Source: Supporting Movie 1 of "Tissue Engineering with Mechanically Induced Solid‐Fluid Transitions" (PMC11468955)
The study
The authors make small tissues by casting collagen gels in moulds together with cells that cover the gel surface, then study how such tissues hold or change their shape. They mainly use MDCK type II cells, a dog kidney epithelial line, and compare them with NIH-3T3 mouse fibroblasts, which have mesenchymal characteristics.

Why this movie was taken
It is a comparison of the two cell types in a simpler setting, as flat cultures on a collagen substrate instead of around a moulded gel. Left panel, labelled MDCK: epithelial cells. Right panel, labelled 3T3: fibroblasts. No drug or growth factor treatment is mentioned. The images are greyscale and appear to be phase contrast, with no fluorescent marker, so cell outlines and bright edges come from the optics. The printed clock runs from 0 h to 15 h over 16 frames, about one frame per hour. Scale bar 100 µm.

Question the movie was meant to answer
How do the cells of each type move on flat collagen over 15 h, and do the two types differ?

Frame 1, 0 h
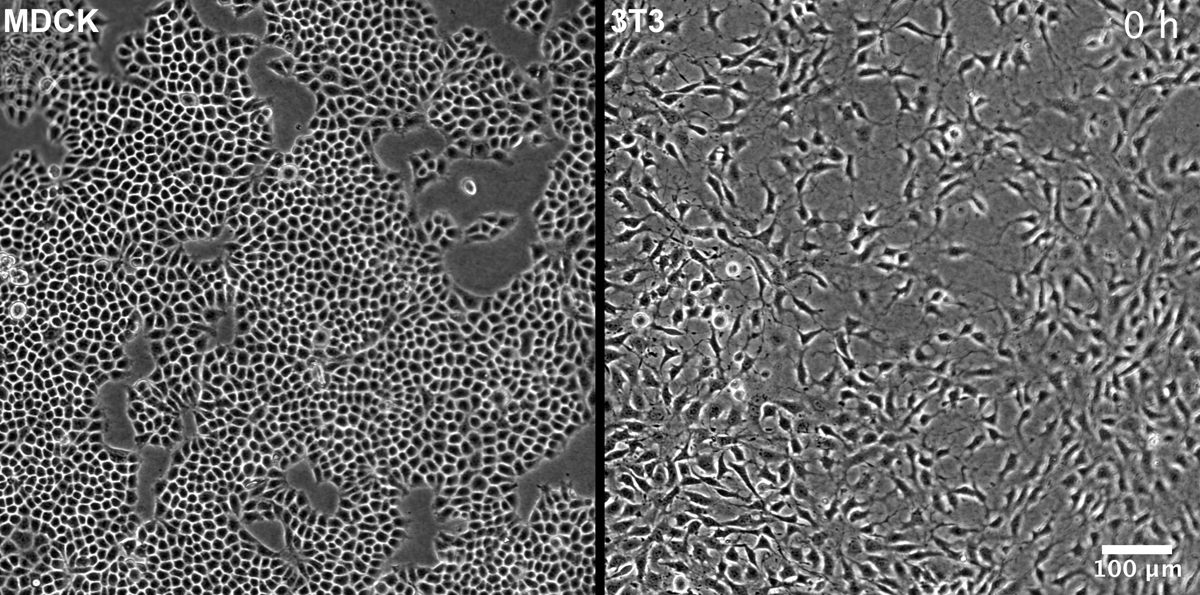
MDCK cells build an epithelium: in this line E-cadherin junctions, coupled to the actomyosin cortex, hold neighbours together, while integrins grip the collagen below. 3T3 fibroblasts also pull on collagen through integrins, but they generally make weaker, short-lived contacts and crawl as individuals. The movie asks how this difference in cell-cell coupling shapes movement over 15 h, when both types have the same kind of substrate and some free space.

At the start, the MDCK cells already form a nearly confluent, cohesive sheet. They pack as small polygons sharing continuous borders, which phase contrast renders as bright outlines. Several cell-free gaps remain, and the cells around them stay attached to the sheet, giving smooth, often concave margins. Such margins could reflect tension along the edge, though a still image cannot show it. A few cells inside the largest gap also cling together as a small island or strip.

The fibroblasts form no sheet. They are spindle-shaped or stellate, extend thin processes across open collagen, and vary in density, with only loose local alignment. A few rounded, refractile cells may be dividing, poorly attached or dying. The two cultures therefore begin with different organisation and coverage, which matters when comparing their movement; no motion can be judged yet.

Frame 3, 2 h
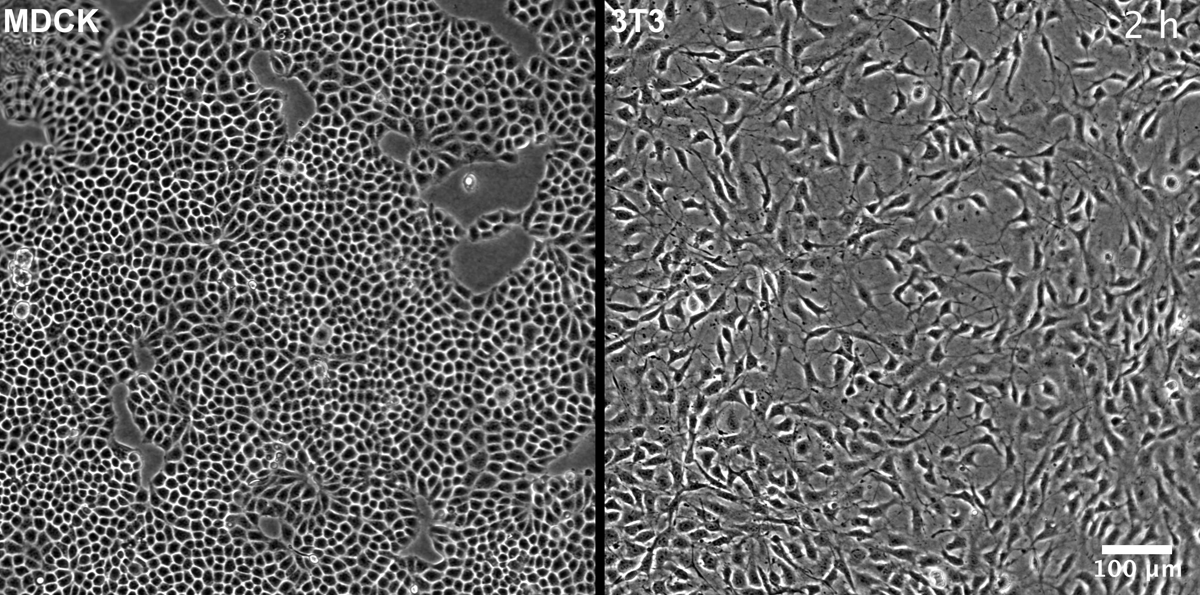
The MDCK sheet is closing its gaps collectively. Border cells advance while staying joined to their neighbours, several small openings have sealed, some within the first hour, and the open area falls from about 9% to 4% of the field. Cells near an edge move at roughly 3 to 4 µm/h, against little more than 1 µm/h deep in the sheet. Around the closed sites, cells stretch and converge like petals, so closure deforms cells behind the edge as well. The island in the largest gap joins the outer margin within the first hour, while its inner end only abuts the sheet, so the space is now divided into two smaller holes. Lamellipodial crawling and a contractile actomyosin cable could both pull the margins inward; the smooth edges fit a cable, but unlabelled images at hourly intervals cannot separate the two. Division alone cannot fill this much space in two hours: cell number rises by only a few per cent while cells become slightly larger, so spreading contributes.

The 3T3 cells rearrange without a shared front. Individuals shift, reorient and remodel their processes, and some move into sparse areas, while neighbours change from hour to hour. Rounded cells appear and disappear, which could reflect division, though detachment is also possible. This supports weak cell-cell coupling, but hourly sampling prevents tracking most cells reliably.

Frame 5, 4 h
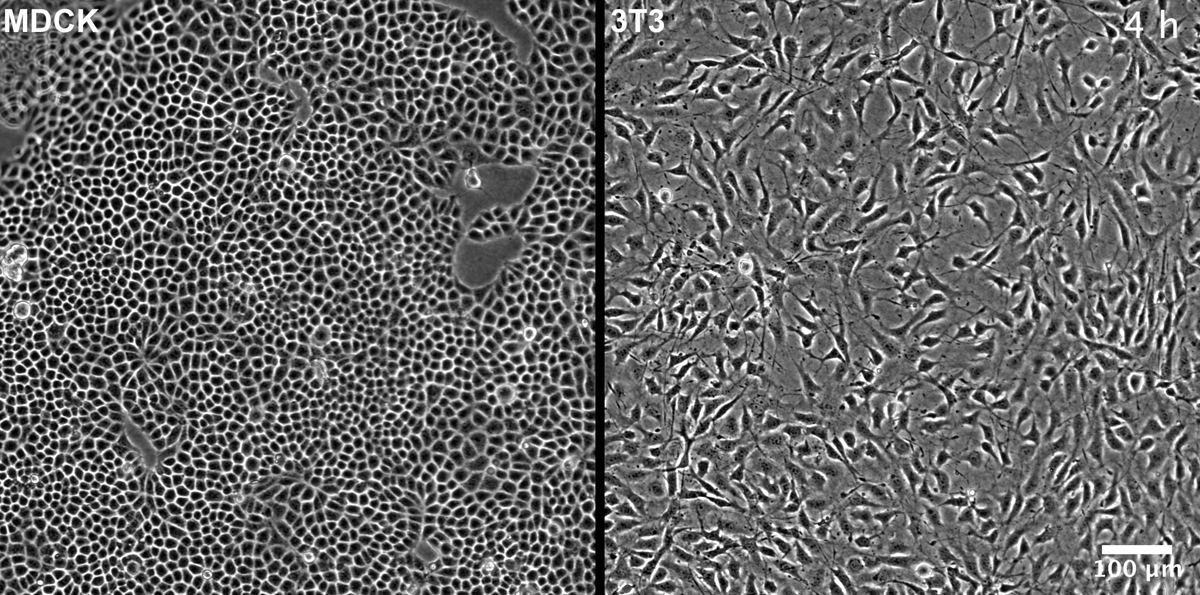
The MDCK sheet keeps sealing its openings, and it relaxes where closure is finished. The small hole beside the large gap and one of those near the lower edge have closed, a second near the lower edge has shrunk to a small remnant, an upper gap has narrowed to a slit, and an elongated one has shortened as well as thinned, as if opposing margins join progressively along its length. The wider gap below the strip shrinks less, by about a third, probably because its margins have farther to travel. The strip is now continuous with the outer margin and holds more cells, but its inner end meets the sheet only at a narrow contact. A rounded cell that lay alone in the large gap is reached by the advancing margin. Cells around an earlier closure site have lost much of their petal-like stretch and look polygonal again, suggesting that cortical tension and junctions redistribute the strain; small neighbour exchanges could contribute.

The 3T3 cells disperse into the sparse central area, making coverage more even without forming a continuous sheet. In one crowded region they now lie as parallel spindles. Steric crowding with contact guidance could produce this local order without strong adhesion; traction-aligned collagen is another possibility, but its fibres are not visible.

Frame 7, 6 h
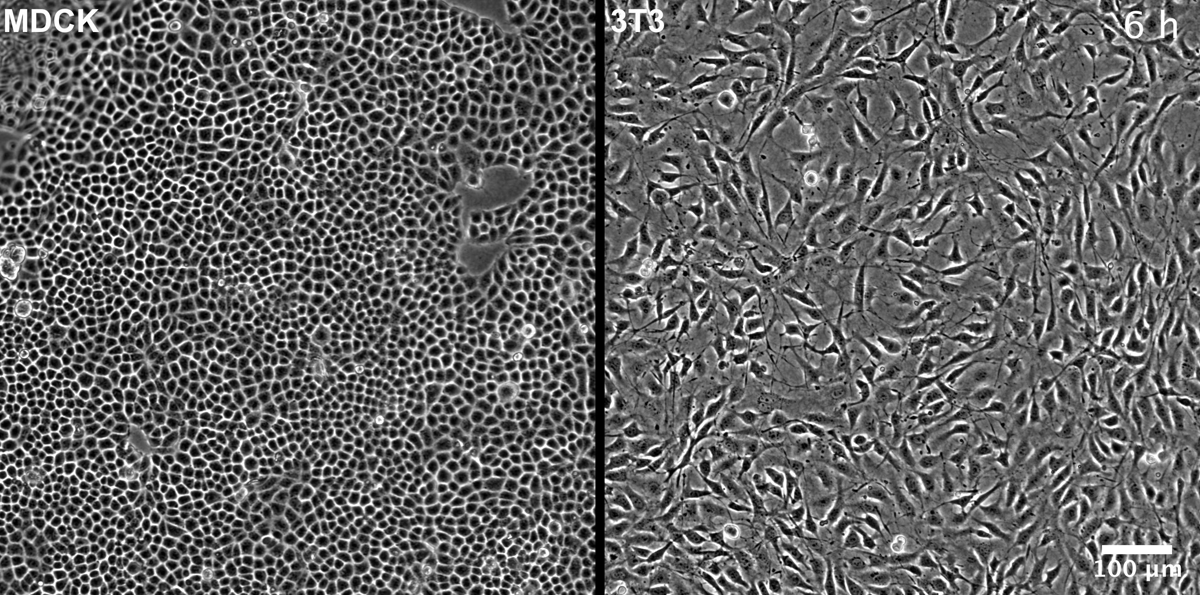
The MDCK sheet continues to heal as one connected tissue, and the remaining openings are at different stages of the same process. The upper slit has almost sealed into a narrow seam, the elongated gap has shortened to a small remnant, the last opening near the lower edge has closed, and even the wider gap below the strip is now clearly smaller, mostly in the second hour. The strip has become a compact block, broadly continuous with the outer margin, whereas a narrow cleft separates its inner end from the sheet, so it works as a peninsula rather than a full bridge. Cells bordering the large gap stretch toward it, which suggests crawling contributes alongside any contractile cable. Border cells move about 2.5 µm/h, and cells far from any edge keep their neighbours and move about 1 µm/h, so motion concentrates near free edges.

The 3T3 cells keep exchanging positions throughout the culture. Several spindles and processes converge on a spot that persists for two hours, perhaps a traction focus gathering collagen, or simply a site of mutual contact. Some rounded cells are replaced by others elsewhere, fitting division; an irregular, fragmented-looking pair may be dying.

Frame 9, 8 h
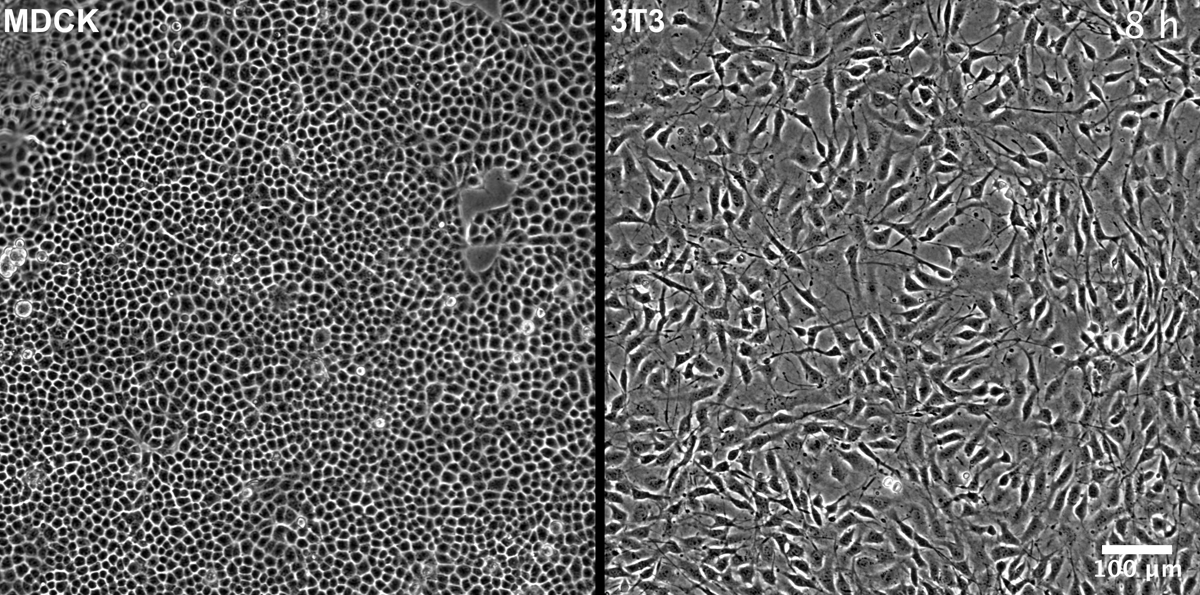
The MDCK sheet has finished another closure, and its remaining repair is confined mainly to the large gap and the openings at the field edges. The remnant of the elongated gap has sealed, leaving stretched cells that converge on the site, the same petal-like strain seen after earlier closures. Both holes beside the strip are smaller but still open. The strip stays continuous with the outer margin, while its inner side faces the sheet along a narrow bright line, a tight cleft or an unsettled contact. With less than 1% of the field open, the sheet begins to crowd: it gains roughly 10% more cells in these two hours and their areas shrink, from division, inflow from outside the field or both. Away from the margins, cells largely keep their neighbours and their movement falls below 1 µm/h.

The 3T3 cells continue to crawl and reorient individually, but unevenly: spindles change places around a broad, very flat cell that hardly moves, so extensive spreading may go with slower migration. The earlier convergence looks weaker at 7 h, but spindles and processes still meet at the same site at 8 h, so a lasting focus remains possible. Rounded cells and close pairs appear and vanish within about an hour, which fits mitosis, although daughters cannot be followed reliably.

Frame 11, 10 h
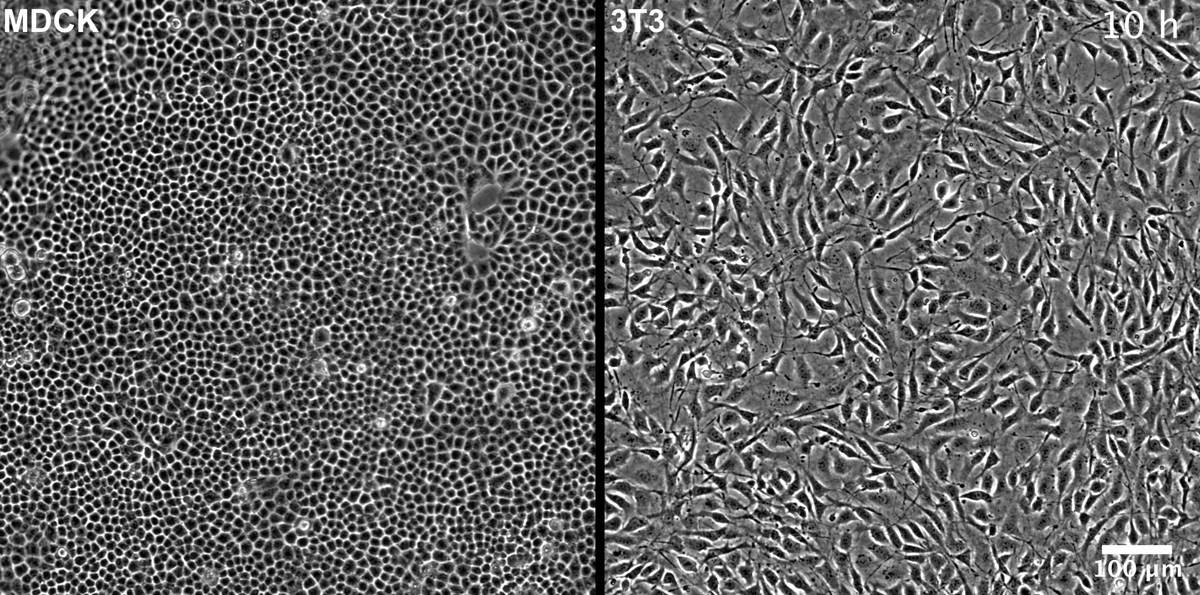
The MDCK sheet is drawing its last large wound toward closure on both sides of the strip. Both holes shrink within each hour, and by 10 h only two small openings remain, divided by the strip, whose inner side still meets the sheet along a bright, unsettled line. Cells bordering them, especially on the outer side, remain larger than those far away and stretched, but spreading is not the net source of cover: cell number around the wound rises faster than the covered area, and cells for roughly 100 µm around drift inward at 1 to 2 µm/h. Movement into the wound, with division probably adding cells, therefore supplies the patch, driven by crawling, cable contraction or both. The opening at the top edge is reduced to a trace at the limit of the field. At the elongated gap's closure site, the petal-like pattern fades into ordinary polygons. The whole sheet keeps crowding, with about 10% more cells than two hours before, and distant cells move only about 0.7 µm/h although the wound is still open.

The 3T3 cells keep trading places without building lasting borders. Spindles turn and regroup around the same broad, flat cell, which again barely moves. Several rounded cells appear at 9 h, including a large refractile one, and most are gone from those sites by 10 h, consistent with mitotic rounding followed by respreading, though detachment remains possible.

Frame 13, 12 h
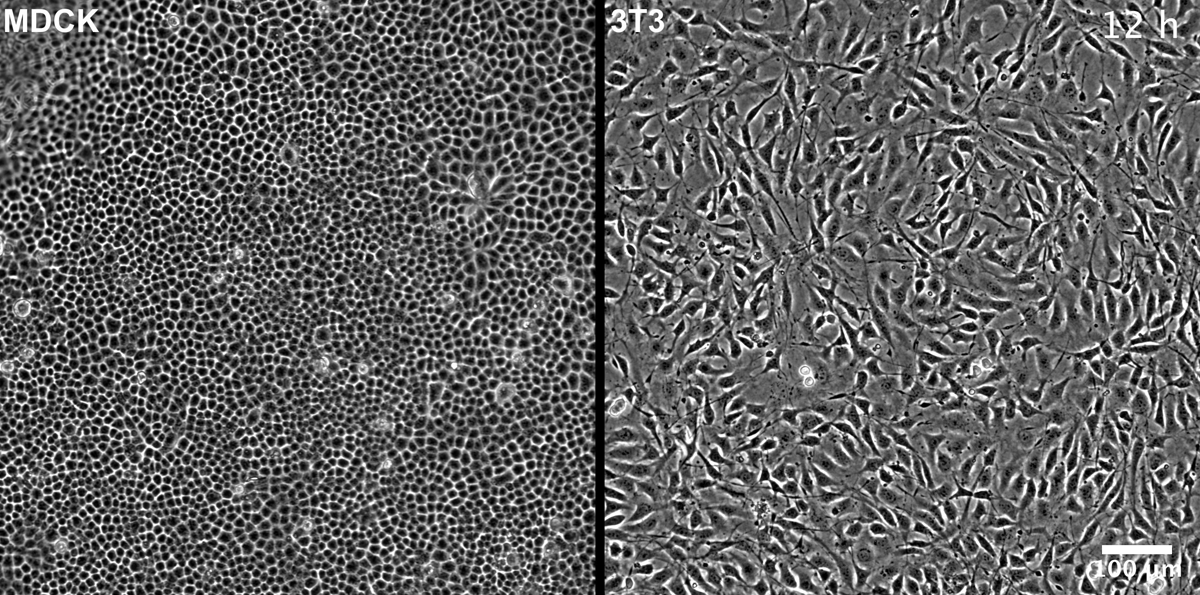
The MDCK sheet seals its last large wound. Both holes beside the strip are reduced to small remnants by 11 h; by 12 h neither is visible as open collagen, only a pale patch about one cell wide remains at the upper site, and the bright line along the strip's inner side gives way to ordinary cell borders, so the strip is now part of a continuous epithelium. Bordering cells point radially into the upper closure site as a tight rosette, while the lower site shows less obvious convergence. The rosette fits the margin being drawn to a point while the cells stay joined, by crawling, cable contraction or both. Cells around it remain larger than those farther away, yet they become more numerous and smaller as the wound closes, so the patch is filled by cells drawn in from within about 120 µm, with division probably helping, rather than by net stretching. Distant cells move only about 0.6 µm/h and hardly rearrange.

The 3T3 cells keep moving and reorienting without becoming a sheet. Long spindles and processes converge on the same spot as in earlier hours and look more radial by 12 h, suggesting shared contact or a traction focus in the collagen. The broad, flat cell still barely moves. Paired, refractile rounded cells appear at 11 h and, at other positions, at 12 h; they resemble daughters after mitosis, though loosely attached cells could look similar.

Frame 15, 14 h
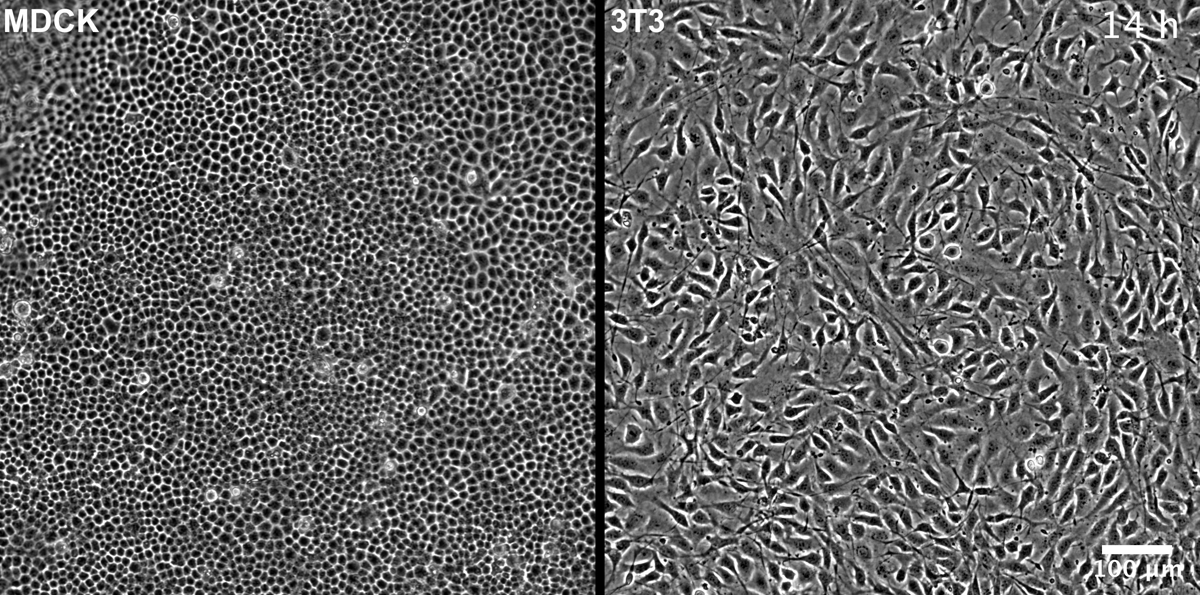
The MDCK sheet now has no visible wound and is relaxing from its last closure. The upper rosette persists at 13 h, but by 14 h its radial cells have shortened and largely merged into the polygonal mosaic. Cells around it remain about a third larger than distant cells, so shape recovers before cell area evens out. As junctions and cortical tension redistribute the strain, distant cells barely rearrange, moving only about 0.5 µm/h: crowded and without free edges, this sheet is nearly static. A bright cell beside the closure, seen as a crescent at 12 h, has rounded up by 13 h and is still there at 14 h, either dividing or being extruded.

The 3T3 cells keep moving, although no large free area remains. Their convergence focus persists while its members change: spindles retract from one side by 13 h, exposing a flat region, and others align into a long bundle on another side by 14 h. A lasting focus makes local traction or aligned collagen more plausible than chance contact, without proving either. Near the focus, a rounded pair at 13 h is followed by small, compact paired cells at the same site, good but indirect evidence of division and respreading.

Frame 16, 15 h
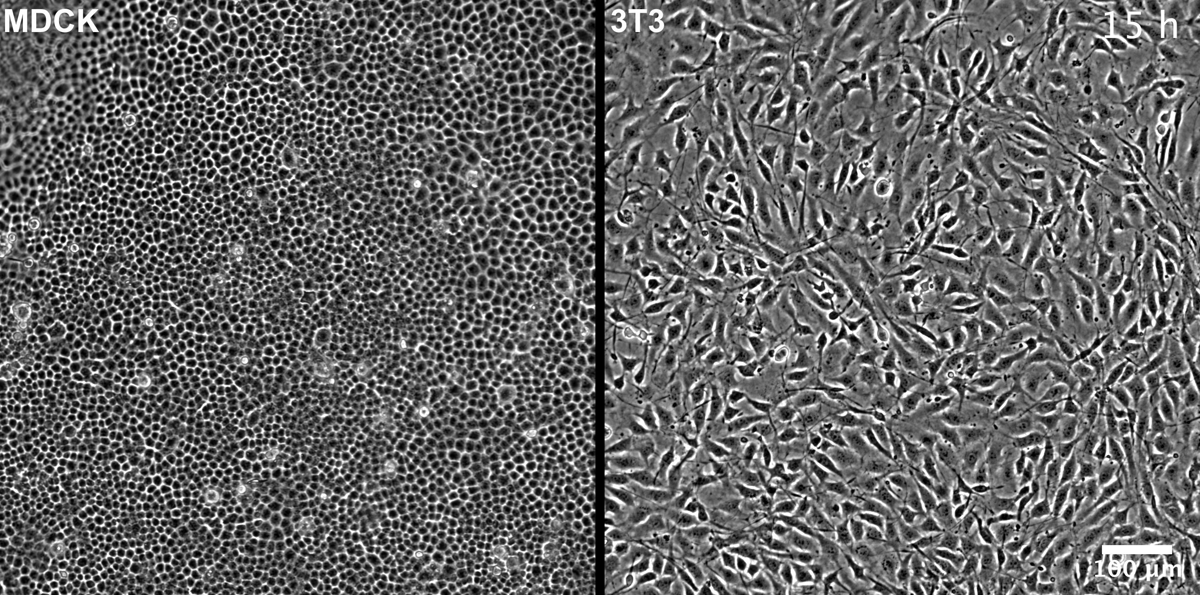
The MDCK sheet ends in a nearly static state: it stays continuous, neighbours keep their relative positions and move only about 0.5 µm/h, and traces of strain remain as larger cells around the last closure. The bright cell beside that site is now irregular and duller but still present, so neither division nor extrusion is confirmed. Crowding and E-cadherin junctions probably limit movement: the field holds roughly half as many cells again as at the start, each correspondingly smaller.

The 3T3 cells remain mobile at high coverage and show no comparable arrest. Spindles re-enter the flat region exposed beside the focus and point toward it, while the long bundle persists on the other side. The focus, displaced by about a cell length at 13 to 14 h, is back where it lay at 12 h, which fits a lasting attachment or collagen cue at that site better than a freely drifting cluster, although the gel itself cannot be seen. Rounded cells again disappear from some sites and appear at others.

Over 15 h, MDCK cells move mainly as a connected sheet to close gaps and slow progressively as they crowd; fibroblasts keep rearranging individually, with transient local alignment around a few lasting convergence sites.

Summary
MDCK cells behave as a mechanically coupled epithelium that closes its gaps, crowds and comes nearly to rest. In this line, E-cadherin junctions link neighbouring actomyosin networks while integrins grip collagen, so an advancing border cell pulls on the cells behind it. At 0 h the sheet covers about 91% of the field but has many gaps. Several seal within 2 h and more by 4 h, when less than 2% is open. The elongated gap closes by 8 h. The largest, divided by a strip of cells that fuses with the outer margin early but with the inner one only at the end, closes by 12 h. Cells stretch toward each closure site, then regain polygonal shapes within hours. The last wound is filled by cells moving in, probably helped by division, rather than by net stretching. Crawling, cable contraction or both could drive closure. Cell number in the field rises by roughly half over 15 h, mostly after 4 h, and median cell area falls by about 30%.

3T3 fibroblasts begin as separate spindle-shaped and stellate cells. They disperse into the sparse area by 4 h, then keep reorienting and exchanging neighbours through 15 h. Coverage becomes denser, and local bundles and convergences form, but no sheet with lasting borders appears. Weak cell-cell coupling probably explains this, while division may add cells.

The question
The two types differ: the epithelium arrests and the fibroblasts do not. MDCK cells move collectively, fastest beside free edges (3 to 4 µm/h in the first hours), keep most neighbours and slow progressively. Cells far from edges fall from about 1.3 µm/h at the start to 0.6 to 0.7 µm/h by 10 h, before the last wound seals, and to about 0.5 µm/h at the end. Loss of free edges is therefore not the whole cause; crowding probably contributes, as in other MDCK monolayers, where division raises cell number and slows migration (PMC5990758). 3T3 cells move individually, change neighbours and remain mobile at high coverage: the resemblance between images an hour apart stays low throughout, while in MDCK it rises.

The movie answers clearly for the style of movement and for the arrest, but only partly overall. Hourly frames prevent reliable tracking of most fibroblasts, so their speed and persistence are not measured. Starting coverage differs, only one field per type is shown, and neither junctions nor forces are visible, so the cause is inferred.

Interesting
1. MDCK cells at the last closure recover polygonal shape by 14 h, yet those around it are still about 40% larger than distant cells at 15 h. Junction remodelling may be faster than equalisation of cell area or density; this region may also simply have started sparser. The pattern is fairly certain, the mechanism is not. Segmentation with labelled E-cadherin and myosin, plus laser ablation, could test it.

2. 3T3 processes repeatedly converge on the same few places. One focus recurs at one site from the first hours to 15 h, although its members change and it is displaced by about a cell length at 13 to 14 h before returning. It could be locally gathered collagen, a long-lived attachment or a stable group of pulling cells. I am fairly sure that it recurs, but not why. Collagen reflection imaging with embedded beads, and myosin inhibition, would help.

3. Small bright, rounded cells look more numerous in the MDCK field late (12 and 15 h) than at 0 h, as cells crowd. Crowding is known to trigger live-cell extrusion in epithelia (PMC12571905), but mitosis or loose debris could look the same. I have low confidence, as this is a judgement by eye. Faster imaging with a nuclear marker and a caspase reporter would separate these.

